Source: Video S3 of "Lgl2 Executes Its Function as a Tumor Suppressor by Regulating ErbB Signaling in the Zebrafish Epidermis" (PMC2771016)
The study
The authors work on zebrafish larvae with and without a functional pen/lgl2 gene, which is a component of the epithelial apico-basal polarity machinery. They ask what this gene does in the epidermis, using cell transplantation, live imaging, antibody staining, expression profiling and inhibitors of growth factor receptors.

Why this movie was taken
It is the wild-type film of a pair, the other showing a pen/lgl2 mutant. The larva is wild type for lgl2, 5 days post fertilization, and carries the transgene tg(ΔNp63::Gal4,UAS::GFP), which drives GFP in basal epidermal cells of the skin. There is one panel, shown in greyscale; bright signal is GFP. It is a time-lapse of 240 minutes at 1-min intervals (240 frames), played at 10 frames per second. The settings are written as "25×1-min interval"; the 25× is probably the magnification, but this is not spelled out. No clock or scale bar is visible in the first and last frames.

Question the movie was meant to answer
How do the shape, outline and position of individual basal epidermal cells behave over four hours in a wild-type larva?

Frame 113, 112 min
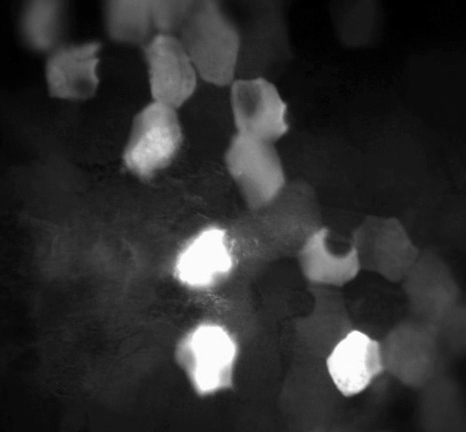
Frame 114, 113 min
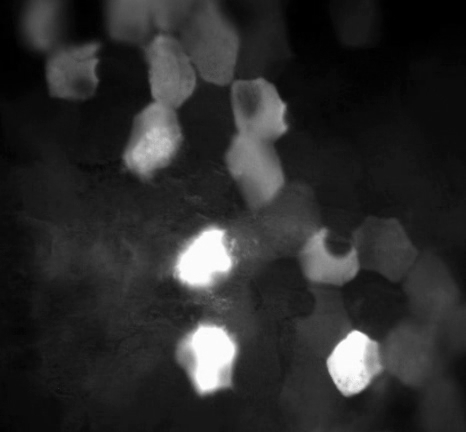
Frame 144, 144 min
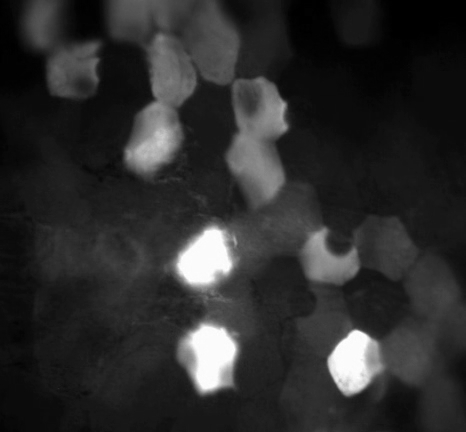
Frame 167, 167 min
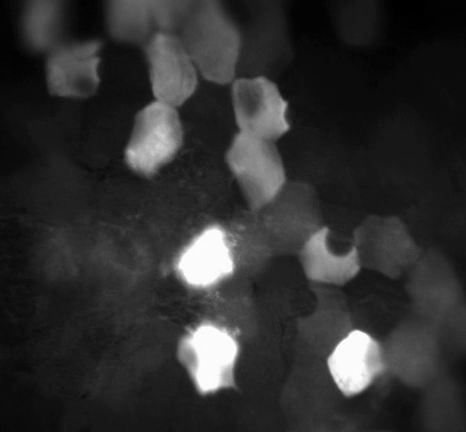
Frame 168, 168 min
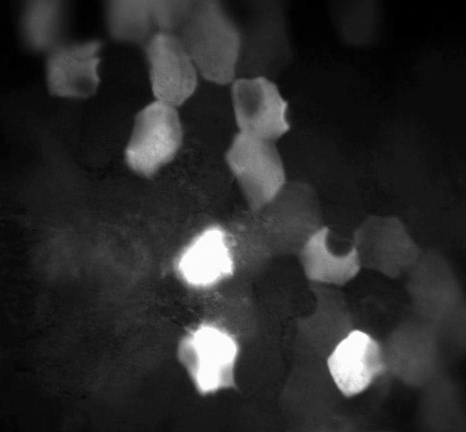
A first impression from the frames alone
One stationary basal cell fills a long-standing GFP-poor patch while comparable patches elsewhere persist. The dimmer patch has a bright rim at 0 min and is still plain at about 61-68 min. It narrows to a notch by 137-144 min and is closed at 164-167 min. At 192-240 min the cell is again in good focus and the broad patch does not return, while the lower central cell keeps both of its patches. Focus alone therefore explains it poorly. Basal cells are known to share the layer with ionocytes, sensory endings and patrolling leukocytes, so an unlabelled occupant may have left or the basal cell may have spread or thickened into a dent. The notes describe the event, but its cause is open. It is the only lasting change in form in an otherwise fixed sheet.

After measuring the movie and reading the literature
One static skin cell fills a dim patch
In a healthy zebrafish larva's skin, one basal cell stayed in place but mostly filled a dim, dent-like patch inside its edge over about an hour and a half, while six comparable dim patches or bites in the same film stayed dim; why it filled is not known.

No depth stack, unsaturated data or markers for other cell types exist here, so what caused this change cannot be tested. What can be tested is whether it happened, and in one cell it did.

The basal layer of larval zebrafish skin is a sheet of polygonal keratinocytes, and Video S3 was made to show that wild-type cells keep their form for four hours. In outline and position they do. But one saturated cell near the centre begins with a dim patch at its lower right edge, behind a bright rim. The patch is plain at 61-68 min, a notch at about 137-150 min and nearly gone at 162-166 min; small flecks remain. Its brightness creeps up from about 70 min and rises fastest between about frames 149 and 165.

Focus is the main artefact. Blur at 20-50 min shrinks the thresholded notch to about a third, reversibly. At matched sharpness of the cell below, the patch core still rises from 165±7 to 229±10 while that cell's two patches do not rise. The match is imperfect: the upper cell's own late edge score is slightly below its sharpest early value. At similar own scores, though, the region reads 176 early and 219 late. Across the field 1 of 7 GFP-poor patches or bites filled and 6 of 6 others stayed dim, while the four bodies used as reference dimmed by about 9-17%. Focus or display change alone is therefore unlikely.

The outer contour beside the patch shifts by only 0.5-2.5 px, against 3-8 px for the bright front. The cell mainly fills area it already covered. I infer cytoplasm thickening into a dent; a shrinking organelle would look similar. Nothing is seen leaving, so a departing occupant remains a guess. Filling is also incomplete.

Repetition is unproven: a hole in the other wild-type film pales, but at an image change. Mutant films are no control.

The paper calls wild-type cells static and shows outlines over 50 min; the patch is not mentioned in what I read. Opened papers describe invading ionocyte progenitors, motile Merkel precursors and a non-migratory unwounded epithelium, but not this. What remains new is one local event in one cell, of modest interest. Confocal stacks with basal membrane, leukocyte and ionocyte reporters would settle the cause.

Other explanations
1. Focus or tilt alone: 0.08. For: defocus reversibly shrinks the thresholded notch and the cell's own late sharpness is slightly lower. Against: the region is brighter late at similar own sharpness, and 6 of 6 comparison features stay dim. A tilt confined to this cell is not strictly excluded.
2. An unlabelled neighbour (ionocyte, mucous cell, leukocyte) withdrew and relieved the dent: about 0.25, one route within the best reading. For: impression-like curve. Against: no occupant is seen leaving at high gain, though an unlabelled cell need not show. The margin along one row moved about 5 px between frames 145 and 169, about 0.1 µm/min on an inferred scale, which is unlike a fast patrolling leukocyte (general knowledge). PMC11528218 reports mature skin ionocytes as not motile.
3. A GFP-excluding organelle or vacuole shrank: about 0.17. For: the patch had a bright outer rim at 0 min. Untested.
4. Outward spreading of the cell: 0.05. The outer contour shifts 0.5-2.5 px outward, less than the front, and part may be blur from the brighter patch.
5. Brightening of the whole cell or display: 0.04. The opposite edge contour moves by at most 1 px at grey 110, and the other cells measured dim.

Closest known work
Nearest opened: PMC2771016, the source. Same film and cells, described as static; it does not describe the patch. What is left as new is one local filling event inside one otherwise static cell.
PMC11528218 (opened, passages): basal-derived progenitors invade neuromasts while mature skin ionocytes do not move. Same tissue; it follows the invader, not a basal cell filling a dent.
PMC12212647 (opened, passages): motile dendritic Merkel precursors in juvenile and regenerating skin; later stage, no dent filling in passages read.
PMC11361710 (opened, passages): unwounded larval keratinocytes are regularly shaped, "indicative of a non-migratory epithelium"; agrees with a fixed sheet, no local filling in passages read.
PMC12327944 (opened, passages): keratinocyte cytonemes; different structure and stage.
PMC10110399 and PMC12516128 (not opened; abstracts): Langerhans cells in adult epidermis.
The title-and-abstract searches are a weak test of absence.

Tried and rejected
Segmentation at grey 110 merged the two bright cells in many frames and was discarded for the upper cell, replaced by cell-specific registration, saturated-region concavity and fixed regions. Notch area alone was rejected because defocus changes it. The 'other cell' points in a check were misplaced and are not used; a check replaced them after checking the seeds on the image. The first Video S1 tracker failed and a check replaced it. My earlier by-eye speed of 10 px in 50 min was withdrawn because the row profile in a check does not support it. A by-eye search for a departing occupant found none.

